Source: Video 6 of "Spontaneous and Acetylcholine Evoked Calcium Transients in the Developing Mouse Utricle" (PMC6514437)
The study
The authors image intracellular calcium in excised utricles (a vestibular organ of the inner ear) from mice of different postnatal ages, and test how the efferent neurotransmitter acetylcholine (ACh) affects it.

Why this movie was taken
It shows live utricular sensory epithelium from a postnatal day 8 (P8) Gad2-G5-tdT mouse, with ACh (100 µM) applied by puff during the recording. The calcium indicator GCaMP5G is expressed under Gad2-Cre control. Blue is resting GCaMP5G fluorescence, mainly reflecting how much reporter a cell expresses; the paper links strong resting signal to hair cells. Green is the fluorescence change (ΔF/F), reporting calcium changes. Single panel, one swept-field confocal plane, 60x water objective, about 21 °C. Axes are in µm (field about 130 µm wide). The printed clock runs from 0 to 55 s, about 0.1 s per frame; a label gives the ACh concentration. The exact puff time and length are not stated for this movie. Fluid motion as ACh washes over the tissue blurs the image; this is an artifact.

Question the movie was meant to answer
Does calcium change in cells of the P8 utricle when ACh is applied, and if so, where and when?

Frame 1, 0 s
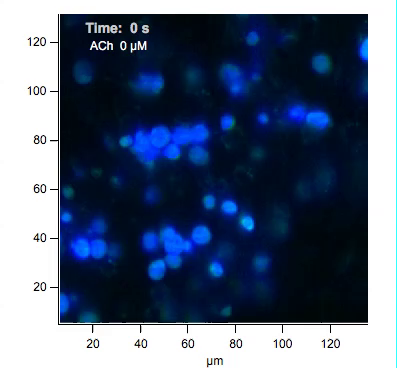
The utricle is the inner-ear organ that senses linear acceleration and head tilt. Its hair cells convert bundle deflection into receptor current, and calcium entering at the base drives transmitter release onto vestibular afferents; supporting cells surround each hair cell. Brainstem efferent neurons feed back by releasing ACh. In other hair-cell preparations, ACh opens calcium-permeable α9α10 nicotinic receptors, and the calcium activates SK2 potassium channels that hyperpolarise the cell. Muscarinic receptors could instead release stored calcium through Gq and IP3, a slower route also open to supporting cells. At P8 the efferent innervation is still maturing, so the puff asks which cells can already respond, and how quickly.

The epithelium is now at rest, with ACh at 0 µM. Resting GCaMP5G marks a scattered subset of rounded cell bodies, roughly 5–8 µm across, some clustered and others isolated. The strongest are probably hair cells, while dim ones may express less reporter, lie out of focus or be supporting cells. The dark gaps are probably filled by cells without detectable reporter, not empty tissue. ΔF/F is low nearly everywhere, with only a faint signal in some cells and at a few cell edges, so no cell shows a clear, large calcium rise, though one frame cannot exclude spontaneous activity.

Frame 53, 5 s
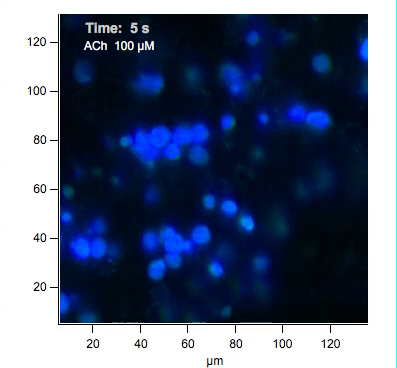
The cells stay at resting calcium through the roughly 4–5 s before ACh, and they have not visibly responded as the label changes to 100 µM. The same cell bodies keep low ΔF/F, with no transient in any cell and no spreading wave. This makes large spontaneous calcium events unlikely during this baseline, although brief or small ones could be missed. The faint ΔF/F at some cell edges stays in place, which fits slight misalignment better than local calcium entry.

At the switch, ΔF/F looks marginally weaker in several cells at once. A slight focus shift as fluid starts to move could explain this, so I would not read it as a calcium fall.

The silence does not yet argue against either ACh receptor route. The label shows that delivery has begun, but not when ACh reaches receptors within the epithelium. Nicotinic entry should follow arrival quickly, whereas muscarinic Gq–IP3 store release would probably lag by seconds.

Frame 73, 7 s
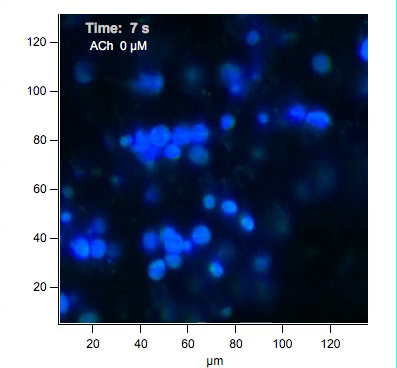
The reporter-expressing cells stay near resting calcium throughout the labelled ACh application, which lasts about 2 s before the label returns to 0 µM. A few cells in the clusters look marginally brighter in ΔF/F by the end, but the difference is close to frame-to-frame flicker, and no cell stands out from its neighbours with a clear transient.

The cells therefore show no large, whole-cell calcium rise within 2 s of the label switching on. That weighs somewhat against strong, rapid nicotinic entry, but does not exclude it: in other hair cells, α9α10 calcium entry is confined near efferent synapses and could be missed in this plane or by GCaMP5G. ACh may also have reached the receptors late; the tissue shows no obvious blur from fluid motion yet.

A muscarinic Gq–IP3 response remains possible. The label reports delivery, so ACh may linger in the tissue, and store release could begin after the puff ends.

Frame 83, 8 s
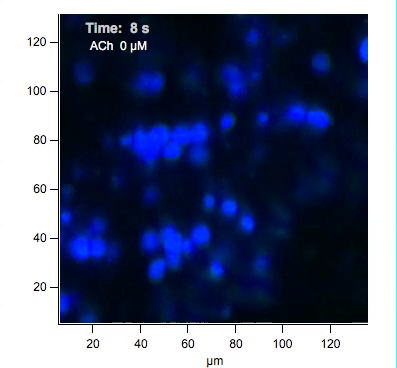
The cells still show no calcium rise in the second or so after the label returns to 0 µM. Instead, ΔF/F fades smoothly over about 1 s in nearly all reporter-expressing cells, strong and dim, clustered and isolated, while their outlines soften. A fall this uniform, with no starting cell and no spread, fits fluid motion defocusing the tissue better than calcium clearance. If so, the ACh-carrying fluid is probably only now moving across the epithelium, and the earlier quiet period says less against fast nicotinic entry than I suggested.

A real fall is possible: SK2 hyperpolarisation could close voltage-gated calcium channels in hair cells and let pumps lower cytosolic calcium. I would expect that to vary with cell type and efferent receptor expression, whereas here even the dim cells fade together. Because defocus could also hide a small rise, nicotinic and muscarinic responses both remain open until the image sharpens.

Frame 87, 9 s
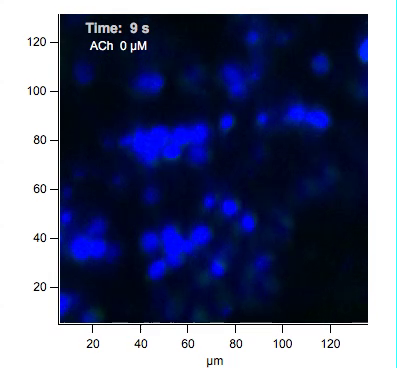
The whole epithelium is now being pushed out of place, so calcium cannot be read reliably in any cell. Over roughly 0.4 s, ΔF/F drops to almost nothing in the strongly labelled cells, probably hair cells, in clusters and isolated cells together. Faint ΔF/F meanwhile appears in a few diffuse patches where resting reporter is weak, between and below the lower clusters. This supports my guess that moving fluid is disturbing the tissue, although it does not show when ACh reached the receptors.

The patches form as the cells jump by a few micrometres, so they are probably labelled cells shifted sideways or brought in from another depth, not supporting cells beginning a muscarinic calcium release. They are dim, borderless and appear with the displacement, and none of them stands above the tissue's earlier level.

The displacement also affects how resting calcium is read. In a related study ΔF/F was scaled to each pixel's lowest value (PMC8455828). If that was done here, a moment like this could set the zero, and the faint ΔF/F in nearly every cell at rest would be partly an offset. Fast nicotinic and slow muscarinic responses both remain open until the tissue settles.

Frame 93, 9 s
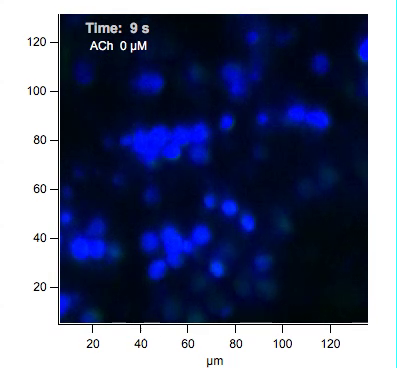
The cells are sliding back into place and have not yet shown a calcium rise, about 4 s after the ACh label first switched on. Over roughly 0.6 s, ΔF/F returns in most of the field, and the ΔF/F pattern moves back by a few micrometres towards the cells' resting positions as it does so.

Weakly labelled cells recover fastest: the dim cell beside the left-hand cluster, several near the lower edge and a scattered few to the right now look like rounded bodies. A slow muscarinic start in supporting cells would look similar, but each of these cells is still below its own level before the puff, so resettling is enough to explain the gain. They probably lie at a slightly different depth, which the shifted focus favours for the moment.

Strongly labelled cells, probably hair cells, regain a little ΔF/F in the lower clusters, while the large upper cluster lags. That difference fits tissue that is still tilted or out of focus at one end. A real response would have to be local and exceed the earlier level.

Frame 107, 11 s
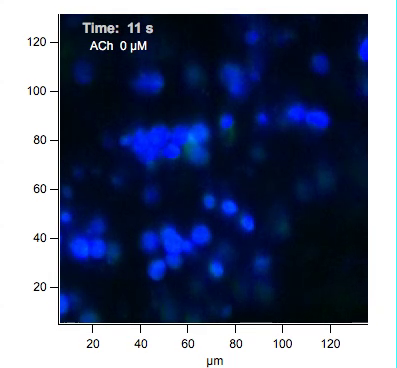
A wedge-shaped, weakly labelled structure now starts a real calcium rise, about 4 s after the ACh label came on. It lies between the end cell of the large upper cluster and the dim cell beneath it. Its ΔF/F appears within about 0.3 s, then strengthens over the next second to about twice its level before the puff. At about 9.9 s a narrow signal appears abruptly just below a neighbouring isolated cell, whose own body changes little. Such local, staggered starts are hard to explain by whole-tissue refocusing.

Both structures fit into the gaps beside strongly labelled cells, so supporting cells or their processes are the likeliest sources, with a calyx or other nerve ending also possible. The delay would suit muscarinic Gq–IP3 release, but late ACh arrival would permit nicotinic entry, and spontaneous activity could fall here by chance.

Strongly labelled cells, probably hair cells, regain ΔF/F gradually and broadly, as resettling would produce. The lower-edge cells also keep brightening but remain below their level before the puff, so they give no evidence of a response.

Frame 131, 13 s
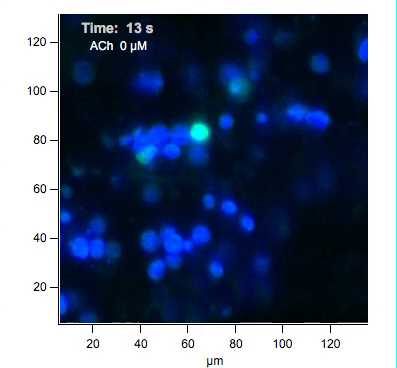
One cell at the right end of the large upper cluster now undergoes a strong calcium rise, starting about 5.5 s after the ACh label came on. Its ΔF/F climbs across the whole rounded body in about 1 s, then stays at the display's maximum to 13 s, which may hide further change. Its clear resting reporter makes it probably a hair cell.

A cell on the cluster's lower-left edge rises at nearly the same moment, over 20 µm away, and one above the cluster follows about 1 s later, more gradually. Most other cells only return to their earlier level as the tissue settles, so refocusing cannot explain these rises. The wedge beside the hair cell peaks as the hair cell begins to rise, then fades, making it a brief, real transient of about 2 s. It could have helped excite its neighbour, but nothing here shows that it did.

In a companion recording of this same field without ACh, the edge cell and the wedge each fire similar transients, so both are probably spontaneously active supporting cells. The hair cell stays flat there for a minute, so its rise is the better candidate for an ACh response. Its lag and sustained, whole-cell signal suit muscarinic Gq–IP3 release, which related work reports in some vestibular hair cells (PMC8455828); late nicotinic activation remains possible.

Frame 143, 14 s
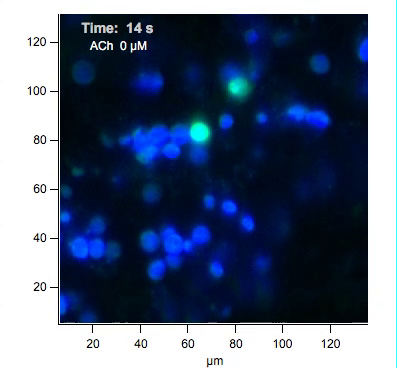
The three responding cells are now in different phases of their calcium signals, about 8–9 s after the ACh label came on. The cell above the cluster keeps climbing for about 1 s, until ΔF/F clearly marks its rounded body. The probable hair cell at the cluster's right end stays high, though display saturation could hide a change. The cell on the lower-left edge has already begun to fall, so it probably had a smaller, shorter response in which pumps now outpace calcium supply.

Their neighbours stay flat, even those touching the brightest cell. This suggests each cell sets its own timing, perhaps through differences in receptor number, stores or ACh access. In other inner-ear tissue, gap junctions couple supporting cells but not hair cells, so the lack of spread fits hair cells without proving it.

The slow climb after the label ended favours muscarinic Gq–IP3 release over a brief nicotinic influx, but lingering ACh, voltage-gated calcium entry or spontaneous activity remain possible.

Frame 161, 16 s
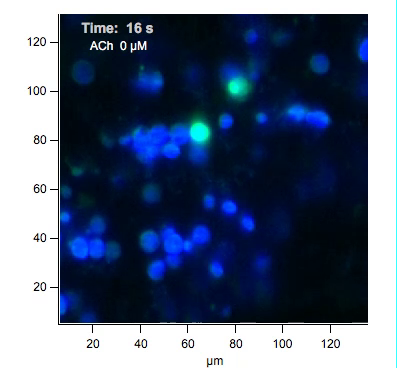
The responding cells now split between one that recovers and two that keep calcium high, about 9 s after the ACh label ended. The cell on the cluster's lower-left edge fades to near its neighbours' level over about 2 s, ending a response about 3.4 s wide at half height. Its recovery shows that GCaMP5G can follow a fall at this speed, so the signal in the probable hair cell at the cluster's right end reflects continued calcium supply; even its unsaturated margin is still holding.

The cell above the cluster pauses in its climb and holds a steady level from about 14.5 to 16 s. Its left part is brighter than the rest, but both parts stay constant together, so this unevenness need not be a local calcium source. Uneven reporter, a nucleus that excludes it, or the way the optical plane cuts the cell could all produce it.

No other cell body clearly joins. A few puncta in a short row beside the paired cells above the large cluster light up within about 0.5 s near 15.5 s, probably in a thin process rather than a cell body. Plateaus outlasting the label fit muscarinic store release sustained by calcium entry, but lingering ACh or spontaneous activity could also produce them.

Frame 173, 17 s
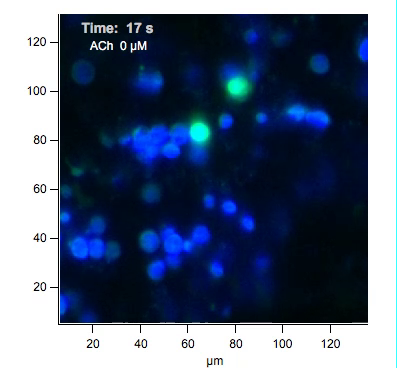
The cell above the cluster now raises its calcium a second time, stepping up from the steady level it had held, about 10 s after the ACh label ended. From about 16.7 s ΔF/F climbs over roughly 1 s in every part of the rounded body, and the dimmer right side gains in proportion to the rest. A uniform step of this kind fits extra calcium throughout one cell, with a fixed unevenness in reporter or optical section, better than a wave spreading from the left side.

The cell did not recover between the two climbs, so this is not an oscillation. A second bout of store release, or calcium entry recruited to sustain the first, could raise the level in two stages; in other cells, store-operated entry often follows IP3-driven release. Spontaneous voltage-gated entry remains possible.

The probable hair cell at the cluster's right end reaches its highest level, judged from its unsaturated margin, and the cell on the lower-left edge stays recovered. The other cells remain near baseline, so the renewed rise is local rather than tissue movement.

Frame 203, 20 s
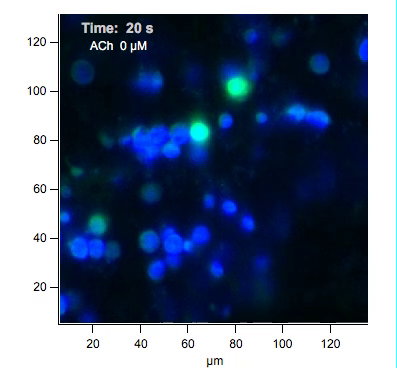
A fourth cell now starts a calcium rise, about 12 s after the ACh label ended. This weakly labelled cell, just above the left-hand lower cluster, stays at baseline until about 19.3 s. ΔF/F then climbs across its whole rounded body and is still rising at 20 s. The cells touching it stay flat, so neither tissue movement nor spread from a labelled neighbour explains the start.

Faint, borderless patches of ΔF/F also appear at about this time in nearly unlabelled tissue between this cell and the large cluster. They are probably low-expressing supporting cells or processes, and they show that dim cells can be active while the bright ones are quiet.

The fourth cell's weak resting GCaMP5G leaves its type open: a supporting cell or a low-expressing hair cell. So long a delay makes brief nicotinic entry during the puff unlikely. Slow muscarinic Gq–IP3 signalling or lingering ACh could explain it, but spontaneous activity is a strong alternative, since the 5 s baseline was too short to exclude rare events.

The probable hair cell stays bright, though the margin of its saturated image begins to dim slightly. The cell above the cluster completes its second step and then holds.

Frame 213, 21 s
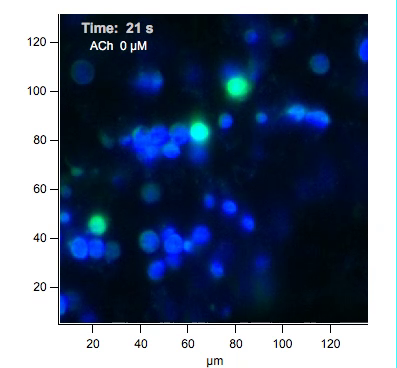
The fourth cell, just above the left-hand lower cluster, keeps accumulating calcium about 14 s after the ACh label ended. Its ΔF/F climbs steadily for another second or so until it clearly marks the whole rounded body, so the rise has now lasted about 2 s, slower than that of the probable hair cell. GCaMP5G can follow faster changes, as that cell showed, so this ramp probably reflects calcium supply outpacing removal for seconds rather than one brief influx. Gradual store release or sustained calcium entry would both fit.

The touching cells stay flat, so this remains a single-cell event with no sign of gap-junction spread. The continued rise makes the response more secure but does not tie it to ACh; delayed muscarinic signalling and spontaneous activity remain open.

The cell above the large cluster holds its level. The probable hair cell still fills the display at its centre, but its unsaturated margin keeps dimming slowly, so its calcium is probably already past its peak. No fifth cell clearly joins, and active cells remain few and unsynchronised.

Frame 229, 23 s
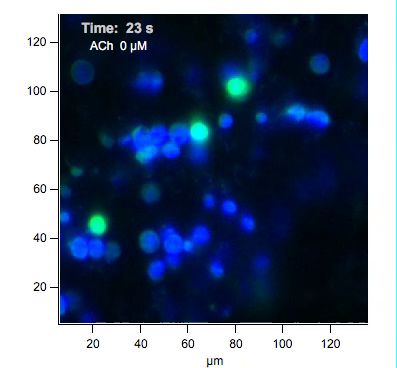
The cell on the lower-left edge of the large cluster, recovered since 16 s, raises its calcium again, about 15 s after the ACh label ended. Its ΔF/F stays near baseline until about 21.9 s and then climbs for about 1 s to nearly the height of its first response, while adjoining cells stay flat. If this is the same cell, its calcium supply restarted about 11 s after its first rise. In the companion recording without ACh this cell fires an event of the same duration, so the pair is better read as spontaneous supporting-cell activity than as two responses to the puff. Repeated IP3-driven store release would fit.

An isolated cell below and to the right of the middle lower cluster also gives a small, abrupt rise at about 21.3 s, mainly on one side of its body, and it is fading within a second or so.

The fourth cell, above the left-hand lower cluster, brightens further until about 22 s and then reaches the display's maximum, so its apparent levelling does not show that supply and removal balance. The probable hair cell keeps dimming slowly at its margin and the cell above the large cluster holds. Neighbouring cells therefore combine sustained and repeating signals, without synchrony or spread.

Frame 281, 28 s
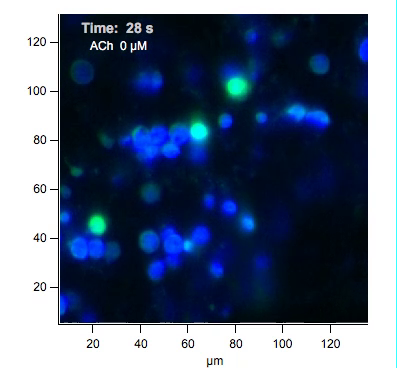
The cell on the large cluster's lower-left edge clears its calcium a second time, while a fifth cell starts to respond. The edge cell's ΔF/F peaks at about 23 s, is half gone by about 25 s and is near baseline by 28 s, so its second rise copies the first in duration. Two matching events about 11 s apart suggest repeated release and reuptake, although bursts of calcium entry remain possible.

The fifth cell, at the lower end of the short row right of the lower clusters, rises over about 1.5 s from 25.5 s and then holds a modest level. The others in its row stay flat, which argues against refocusing. A small cell in the middle lower cluster also rises, in two abrupt steps near 24 and 27 s, each about 0.3 s long, with a slower climb after the second. Steps suggest that calcium arrives in discrete bouts which outpace clearance.

Of the three strongly active cells, the probable hair cell continues to dim at its unsaturated margin, and the fourth passes its highest level near 24 s, so both are probably winding down behind a saturated display. Such late, scattered recruitment fits lingering muscarinic signalling or spontaneous activity better than brief nicotinic entry.

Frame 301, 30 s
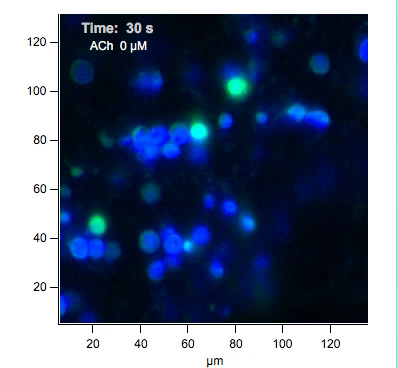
An isolated cell below and to the right of the middle lower cluster fires a sharp calcium burst at about 28.4 s, its second after a smaller one near 21 s. ΔF/F more than doubles within about 0.2 s, mostly on one side of the body, and fades over the next 2 s while its neighbours stay flat. So abrupt a start and so short a life suit a burst of voltage-gated calcium entry or a local store release, and not a slow response to the puff.

The fourth cell, just above the left-hand lower cluster, is now past its peak, about 23 s after the ACh label ended. Its ΔF/F dims gradually across the body while the cells touching it stay steady, so removal has begun to outpace supply. It clears far more slowly than the large cluster's edge cell did, which fits a calcium source that is winding down rather than stopping abruptly.

The probable hair cell also keeps losing signal slowly at its margin, and the cell above the cluster changes little. The fifth cell holds its modest level, while the small cell in the middle lower cluster goes on climbing, which confirms its rise as real.

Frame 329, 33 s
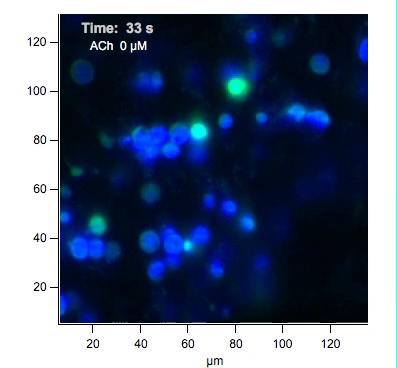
The fourth cell, just above the left-hand lower cluster, is now clearly recovering, about 25 s after the ACh label ended. Its ΔF/F keeps falling smoothly across the whole body, yet it is still well above baseline after several seconds. The edge cell of the large cluster cleared its rises within a few seconds, so here calcium supply is probably winding down slowly, or pumps have a larger load to remove.

The fifth cell, in the short row, keeps nearly all of its modest signal, so its rise is sustained rather than brief. The small cell in the middle lower cluster strengthens further, and neighbours stay flat, so each cell follows its own schedule.

The probable hair cell is recovering too: its margin has dimmed by about a third since 17 s although its centre still fills the display. The cell above the cluster is only slightly below its best level. If lingering ACh drives all of these cells, they must differ in receptors, stores or calcium removal; independent spontaneous activity would also explain the mismatch.

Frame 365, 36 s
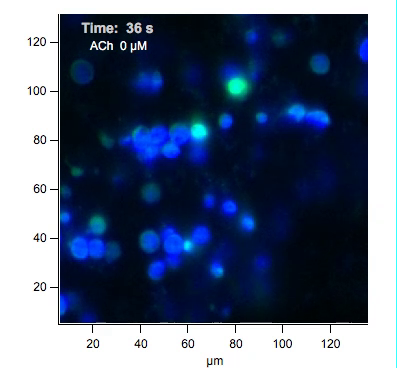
The isolated cell below and to the right of the middle lower cluster fires its third and largest calcium burst, about 28 s after the ACh label ended. From near baseline, its ΔF/F more than triples within about 0.3 s at 35.3 s, mainly on one side of the body, and is already fading by 36 s, while neighbours stay flat. Its three bursts came near 21.3, 28.4 and 35.3 s, about 7 s apart. So regular a rhythm points to an intrinsic pacemaker, such as bursts of voltage-gated calcium entry or repeated store release, and so late a train is hard to credit directly to ACh, although ACh could have modulated it.

The fourth cell keeps recovering slowly, still above baseline. The probable hair cell at the large cluster's right end now looks dimmer and less even as parts of its body drop out of display saturation, the visible continuation of a fall that its margin has shown since about 17 s. The cell above the cluster is still high but also eases slowly. The small cell in the middle lower cluster holds near its highest level.

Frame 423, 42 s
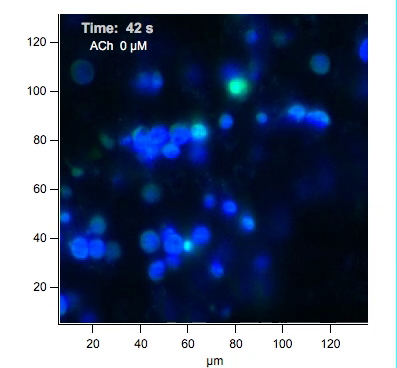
The probable hair cell at the large cluster's right end is now clearly recovering even at its centre, about 35 s after the ACh label ended. The centre leaves display saturation near 37–38 s and falls smoothly, but is still well above its neighbours' level at 42 s. Its margin began to dim near 17 s, so this is the late part of a decline of some 25 s and not the end of a flat plateau. The edge cell cleared its rises within a few seconds, so the slow fall probably reflects supply winding down, or a larger calcium load for the pumps.

The isolated cell's third burst ends by about 38 s, and no fourth follows at the 7 s interval, so its rhythm has paused. The fourth cell approaches baseline, ending a response of over 20 s. The cell above the cluster is still bright but has lost about a third of its signal where the display is not saturated. The fifth cell keeps its modest level and the small cell in the middle lower cluster peaks near 42 s.

No new cell body joins, so activity is waning overall. That fits a fading ACh-driven response, but unsynchronised spontaneous events could also happen to end together.

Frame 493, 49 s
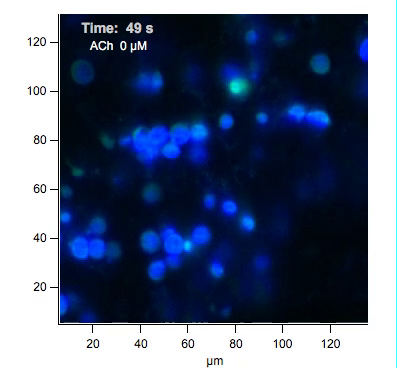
The last strongly active cells are now clearing their calcium, about 42 s after the ACh label ended. The probable hair cell at the large cluster's right end continues its smooth fall but remains nearly twice as bright in ΔF/F as its neighbours at 49 s. It rose in about 1 s and has been falling since about 17 s. Fast supply followed by slow clearance fits a calcium source that winds down gradually while pumps and stores take up the load.

The cell above the cluster has been fading slowly in its unsaturated parts, and from about 44–45 s its bright left centre dims too. The left spot persists mainly because it was the brightest part and leaves saturation last; the left margin fades at least as much as the right, so there is no sign of a separate calcium source on that side.

The small cell in the middle lower cluster weakens steadily from its peak near 42 s. The isolated cell below it gives one more small, slower rise near 49 s, and the fifth cell keeps its modest level, so the decline is not complete. It fits a fading ACh-driven response, but without a longer baseline or a second puff, spontaneous activity remains possible.

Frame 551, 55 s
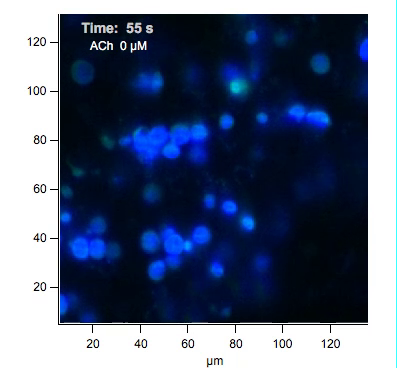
The epithelium is returning towards rest, about 48 s after the ACh label ended. The cell above the large cluster keeps losing ΔF/F slowly over its whole body, with no further step up, and is still the most active cell. The small cell in the middle lower cluster fades but remains brighter than its neighbours, ending a rise that lasted over 25 s. The probable hair cell at the cluster's right end is also still falling, at roughly one and a half times its neighbours' level, so its slow clearance is nearly but not quite finished. The fifth cell alone shows no fall, although slow tissue drift could contribute to its steady signal.

No new cell joins. In this utricle, calcium therefore rose in only a few scattered cells, seconds after ACh delivery. The delay and slow decay of the strongest responders fit muscarinic Gq–IP3 signalling better than brief nicotinic entry. The companion recording without ACh supports a link to ACh for the hair cell, which stayed flat there, and argues against it for the edge cell, which fired there too. Without a receptor blocker, a longer baseline or a control puff, neither the receptor nor ACh dependence of the late-starting cells is established.

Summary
The utricle's hair cells convert head tilt and linear acceleration into calcium-dependent transmitter release, and brainstem efferents modulate them with ACh. In type II vestibular hair cells, ACh can act through α9 nicotinic receptors coupled to SK2 channels (PMC3676758); related work reports muscarinic, IP3-dependent calcium release in specific vestibular hair cells (PMC8455828).

Here, cells stayed near resting calcium through baseline and the labelled application (about 5–7 s). The uniform ΔF/F loss at 8–9 s was tissue motion, a jump of a few micrometres. At 9.5 s a weakly labelled wedge beside the large cluster rose for about 2 s. From 10.8 s a probable hair cell touching it rose in about 1 s, and a cell above the cluster followed in two steps; both faded over tens of seconds behind a saturated display. A cell at the cluster's edge fired twice, 11 s apart. A weakly labelled cell began at 19 s and peaked near 24 s, a small cell rose in steps from 24 s, a fifth cell rose from 25.5 s and held, and an isolated cell fired at 21, 28 and 35 s. Most labelled cells stayed flat. By 55 s most responders had largely recovered, the cell above the cluster remaining brightest.

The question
The movie answers partly. Calcium did rise after ACh, in about seven scattered cells and a few small structures among several dozen labelled cells. The quiet 0 s frame compared with 17 s shows the first two strong responders, 23 s adds the weakly labelled cell near the left-hand lower cluster, and 55 s shows substantial recovery. The first local rise lagged the label by about 4 s and the first strong one by about 5.5 s, but motion around 9 s obscured any small, early response.

A companion recording of the same field without ACh helps to separate causes. The edge cell and the wedge fire there too, with the same durations, so their activity is probably spontaneous. The hair cell and the weakly labelled cell stay flat there for a minute, so ACh dependence is more plausible for them; the cell above the cluster lies outside that view. The baseline here lasted only 5 s and there was no control puff, so the receptor and most cell identities remain unknown.

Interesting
1. The wedge fired about 1 s before the hair cell it touches. A supporting cell might have excited its neighbour, for example by releasing ATP or potassium, or ACh might have reached both. The order is clear, the link is a guess: without ACh the wedge fires and the hair cell stays flat, so the wedge alone is not enough. The hair cell may be type I, as strongly labelled utricular cells were judged by shape in this mouse line (PMC8455828). Puffs with purinergic and muscarinic blockers, then staining of the same cells, would test this.

2. Time courses differed greatly, from rises that faded over 20–40 s to events of 1–3 s. This could mean store release in some cells and brief spontaneous release or voltage-gated entry in others. The differences are clear, although saturation hides true peak heights: the hair cell's unsaturated margin was already falling from about 17 s. Store, calcium-channel and receptor blockers, with long baselines and an unsaturated display, would separate the mechanisms.

3. The isolated lower cell fired three bursts about 7 s apart, each larger than the last, mainly on one side of the body. This looks like an intrinsic rhythm, perhaps of voltage-gated entry. The timing is firm but three events are few, and it was quiet in the recording without ACh, so ACh may have released or sped the rhythm. Repeated puffs with patch-clamp recording would decide.

